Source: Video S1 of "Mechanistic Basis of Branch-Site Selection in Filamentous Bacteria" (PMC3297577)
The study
The authors combine live time-lapse imaging, measurements from still images and mathematical modelling to study how the filamentous bacterium Streptomyces coelicolor controls where its hyphae branch. They follow DivIVA, an essential coiled-coil protein needed for tip growth, as a marker of the complex that organises growing tips.

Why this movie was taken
It follows DivIVA in live, growing hyphae, with no DivIVA over- or underexpression treatment mentioned. The strain expresses divIVA-egfp (S. coelicolor K112 in the methods). Green is taken to be DivIVA-EGFP fluorescence; the grey image showing the hypha as a dark filament is probably transmitted light, though the paper does not say so for this movie. Hyphae grew on 1% agarose pads with Oxoid antibiotic medium no. 3. Single panel, one image every 6 min, 10 frames; printed clock (hours:minutes:seconds) from 00:00:00 to about 00:54:00. Scale bar 3 µm.

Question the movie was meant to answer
Where is DivIVA-EGFP over time as a hypha grows, and how do its position and brightness relate to changes in the hypha's shape?

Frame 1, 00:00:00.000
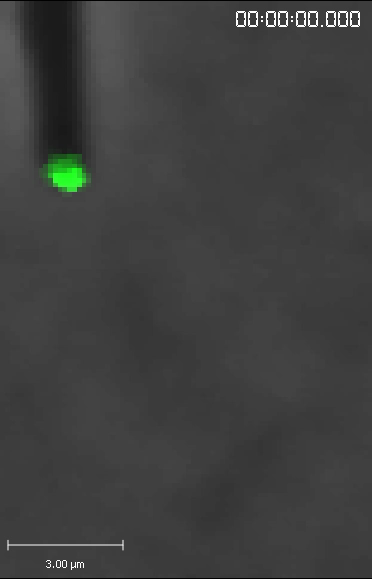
A *Streptomyces coelicolor* hypha is a long, walled, multi-genome cell that grows by polar extension. Other work shows that it adds new peptidoglycan almost entirely at the tip, while the older lateral wall stays largely inert. DivIVA organises this growth: the coiled-coil protein self-assembles on the inner face of strongly curved membrane and, with partner proteins, forms the polarisome that directs wall synthesis. To branch, the hypha must establish a new polarisome on its lateral wall. The assembly could arise there from scratch or come from DivIVA left behind by the existing tip. Following DivIVA-EGFP while the hypha changes shape can help separate these routes.

Here the hypha has one established pole. DivIVA-EGFP forms a single compact assembly about 1 µm across, capping the end of a filament little wider than that, and the roughly 4 µm of hypha visible behind it has no detectable second focus. Small clusters could still lie below the display threshold. The brightest part of the cap sits slightly to one side of the apex, which might bias the growth direction, but one frame cannot show that. The hypha is straight and unbranched here, and a tip carrying this much DivIVA is probably growing; later frames must confirm it.

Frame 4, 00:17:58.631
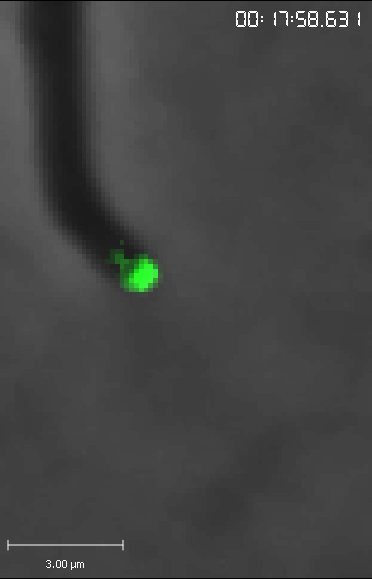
The tip is actively growing, as the first note suspected: it has added about 3.1 µm in 18 min, roughly 10 µm/h, with DivIVA-EGFP staying at its apex throughout. The older hypha behind keeps its shape, which fits wall insertion confined to the pole, with turgor stretching the newly made wall there.

The new segment veers about 40–45° from just beyond the former tip, toward the side where the cap was brightest. That fits an off-centre polarisome directing more wall synthesis to one flank, although an obstacle in the agarose could also have turned the tip.

As it turns, the tip seems to leave a little DivIVA behind. At 6 min the assembly has a bright core on the inside of the turn and a dimmer shoulder reaching to the outer flank. At 12 min the core has moved on, a faint lobe trails it, and a separate, very dim piece lies about 1.35 µm behind the core, on the outer side of the bend. That piece lies where the shoulder was 6 min before, so it was probably shed from the tip assembly rather than assembled afresh. By 18 min it is below the display threshold, dissolved or merely too dim to show, and only a short faint trail remains connected to the apical assembly. No lateral outgrowth is visible yet.

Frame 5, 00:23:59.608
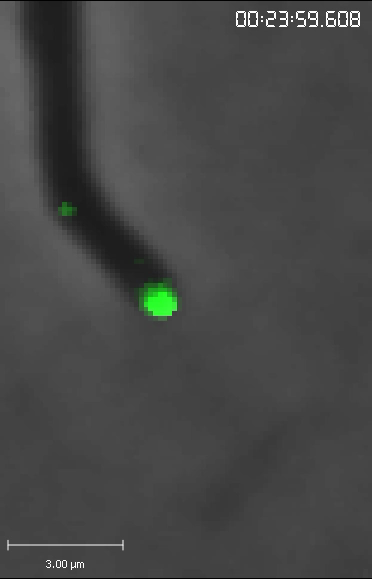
A separate DivIVA-EGFP focus is now visible on the lateral wall, while the main polarisome keeps driving the tip forward. The tip advances about 1 µm in 6 min, keeping its earlier pace. The small, dim focus lies about 3.4 µm behind it, on the outer flank of the bend, with no wall bulge there yet.

This is where the very dim piece of DivIVA was left at 12 min: allowing for the small shift of the field, the two positions agree to within about 0.2 µm, close to the limit of measurement. The tip assembly itself covered this site at 6 min. The simplest reading is therefore that the passing tip left a small DivIVA cluster, which stayed on the wall, fell below the display threshold at 18 min and has since recruited more protein from the cytosol. Because it was not seen at 18 min, continuity is inferred; the first piece could have dissolved and a new one assembled at the same place, perhaps favoured by the more concave inner membrane surface on a bend's outer side. The trail seen behind the tip last time lay nearly 2 µm farther forward and has almost vanished, so it is not the source.

Persistence and brightening would support a true branch seed. The apical assembly looks undiminished, though display saturation could hide a small loss.

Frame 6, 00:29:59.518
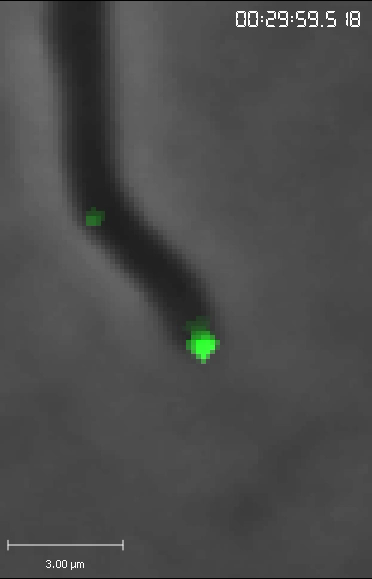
The lateral DivIVA focus persists and stays anchored to the outer flank of the bend while the tip grows away from it. Their separation rises from about 3.4 to 4.4 µm in 6 min, so the tip still extends at roughly 10 µm/h. The hypha as a whole has shifted in the field, but the focus has kept its place on the wall. This persistence makes a transient cluster or brief focal drift less likely. The focus looks slightly broader but not clearly brighter, and the wall there has not bulged, so it probably has not yet accumulated enough DivIVA to start wall synthesis.

The newest growth turns about 20° back toward the hypha's original axis, with DivIVA-EGFP leading it; a shifted polarisome or mechanical guidance by the agarose could cause this. The brightest core of the apical assembly looks smaller, with dim signal behind it. That could mean DivIVA is spreading out or beginning to lag, but defocus or bleaching could look the same.

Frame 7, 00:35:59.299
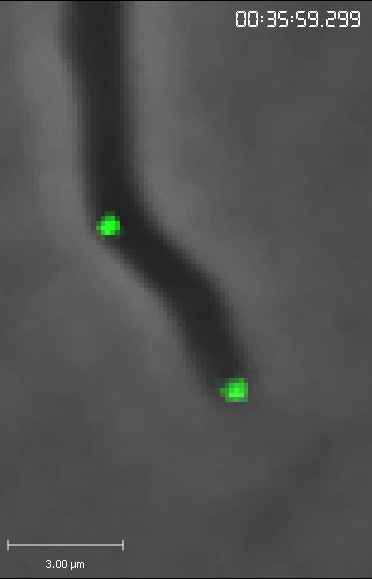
The lateral DivIVA-EGFP focus has grown sharply in place, from a dim patch to a compact assembly about 0.6 µm across and now as bright as the apical one. It still sits on the outer flank of the bend, where the wall shows no clear bulge, so DivIVA accumulation is preceding any visible outgrowth. No fluorescent piece travels between the two sites, which fits the focus recruiting DivIVA from the cytosol and self-assembling. So even if the seed was a remnant of the tip assembly, most of its DivIVA probably arrived later.

The tip adds another 1 µm, keeping about 10 µm/h, although its DivIVA assembly is smaller and dimmer and sits toward one flank. The two assemblies may compete for a shared pool, or the apex may have shed some DivIVA. Bleaching alone cannot explain the lateral gain, but a tilt in focus could contribute to both changes. The dim signal that lagged behind the apex has left no separate focus.

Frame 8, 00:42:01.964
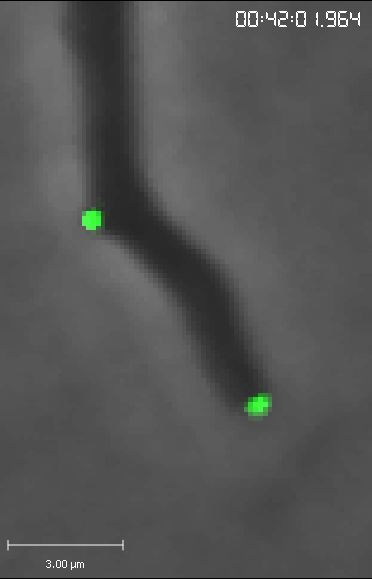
The hypha has started a branch: the lateral DivIVA assembly has become a working polarisome. The wall on the outer flank of the bend now bulges into a short shoulder with DivIVA-EGFP at its outer end. Allowing for a small shift of the whole hypha, the focus has moved outward by about 0.5 µm in 6 min, so it is riding on new growth rather than staying fixed on old wall. DivIVA probably recruits wall-synthesis machinery that loosens and inserts peptidoglycan locally, letting turgor push the wall out. Outgrowth comes 30 min after the first faint piece was left at this site and 18 min after a steady focus appeared there, and it follows the focus's sharp brightening, which fits a need to reach a critical size.

The lateral focus is now compact and as bright as the apical one. The main tip extends by about 0.9 µm, little if at all slower than before. Its DivIVA is more concentrated than last time but not clearly greater in total. The apical loss has therefore stopped while the branch starts, which weakens the idea of progressive depletion by the branch, though focus changes could contribute.

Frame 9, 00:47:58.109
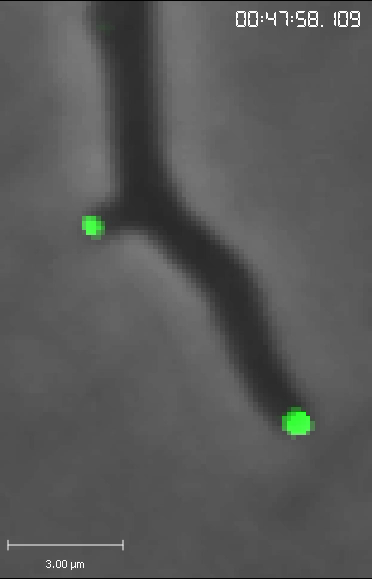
The new polarisome is now building a true side branch. The shoulder has become a short tube, narrower than the parent hypha (about 0.9 against 1.3 µm) and leaning a little forward of perpendicular to its older part, with DivIVA-EGFP riding at its tip. Allowing for a sideways shift of the whole hypha, the branch tip advances about 0.7 µm in 6 min. No DivIVA remains visible at the base, so the assembly has probably stayed intact as wall synthesis carried it outward.

The main tip extends about 0.7 µm, the first interval clearly below its earlier 10 µm/h. Yet its DivIVA-EGFP is now larger and brighter, while the branch focus is about the same size or slightly smaller. A lasting drain of DivIVA by the branch, suggested earlier, now looks unlikely. If the slowing is real, wall precursors, turgor or agarose resistance may limit growth instead.

A very dim signal lies on one flank of the older hypha, about 5 µm behind the branch. It could be another seed, but is too close to threshold to call.

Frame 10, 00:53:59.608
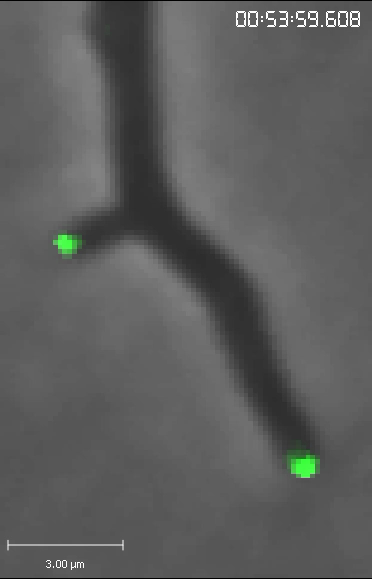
The hypha now has two working polarisomes extending at the same time, so the new one has added a growth site without stopping the old one. The side branch has lengthened into a clear tube, its tip advancing about 0.7 µm in 6 min (roughly 7 µm/h), with compact DivIVA-EGFP at the apex and none visible at its base. It has kept a nearly straight course, leaning about 20–25° forward of perpendicular to the older hypha, which fits a polarisome centred on its apex.

The main tip advances about 0.9 µm, back near its early pace. The slowing suggested earlier was therefore temporary or within measurement error, and does not show that the branch limits growth. Its DivIVA core is slightly smaller, with dim signal trailing on one flank. A similar trail came before the piece left at the branch site, but others left nothing visible, so this one alone is not evidence of another split.

The dim signal on the older hypha has nearly faded, leaving a second seed there unsupported. Overall, DivIVA was probably left on the lateral wall by the passing tip, built up there before outgrowth, then stayed with the new tip.

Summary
*Streptomyces coelicolor* extends by adding wall at its tips. Other work shows that DivIVA organises this machinery from the inner membrane. Here DivIVA-EGFP stays at the main tip while about 8.5 µm of hypha is added in 54 min, roughly 9–10 µm/h. The new growth turns 40–45° early, and the older hypha keeps its shape except where it branches.

The branch site lies on wall that the tip assembly covered at 00:06. At 00:12 the tip has moved on and a very dim, detached piece of DivIVA remains there, on the outer flank of the bend. It is below the display threshold at 00:18. A focus stands at the same place, within about 0.2 µm, at 00:24, now about 3.4 µm behind the tip. It stays there at 00:30 and brightens strongly by 00:36, still without a clear bulge. By 00:42 the wall pushes out beneath it, and by 00:48 a short tube has formed. At 00:54 the branch is about 1.5 µm long and carries DivIVA at its apex, while the main tip also grows. The tip therefore probably left a small seed, which grew before outgrowth and then probably recruited the wall-synthesis machinery. Accumulation from the shared cytosolic pool is likely but not directly seen.

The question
DivIVA-EGFP sits at the growing main tip throughout and at one lateral site, which becomes the new branch tip. The movie answers clearly for position and order in this one hypha: focus without bulge (00:24–00:36), shoulder (00:42), then tube with an apical focus (00:48–00:54). New DivIVA complexes preceding branches on the lateral wall are also reported elsewhere (PMC13432765). It answers only partly for brightness. The lateral focus brightens before outgrowth, but display saturation and possible focus changes prevent measuring a threshold, and main-tip brightness does not track extension simply. The seed's origin is probably the tip assembly, since a detached piece is seen at the future branch site at 00:12. The blank at 00:18 means that dissolution followed by fresh assembly is not excluded. A companion movie from the same study shows a tip assembly dividing openly into two foci, the smaller of which heads a branch. Causation would need perturbation of DivIVA.

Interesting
1. The seed is left on the outer side of a bend, as the bright core of the tip assembly shifts to the inside of the turn. Turning may leave the outer part of the assembly behind, or local membrane curvature may stabilise DivIVA there. One case gives low confidence. Steering tips round bends in microchannels, with sensitive imaging as they pass, could separate these.

2. The apical focus shrinks from about 0.9 µm (00:24) to 0.6 µm (00:36–00:42) as the lateral focus grows, then partly recovers. This could reflect temporary competition for DivIVA, but the recovery argues against lasting depletion. Confidence is low because focus could contribute. Calibrated z-stacks, plus photobleaching one focus and measuring recovery at both, would test exchange.

3. A very dim signal about 5 µm behind the branch lies at the same place on the older hypha from 00:42 to 00:54, clearest at 00:48, beside a slight widening. It may be a stalled or slowly growing seed, or merely background near the display threshold. Confidence is very low. Longer, more sensitive imaging with an untagged control would tell.

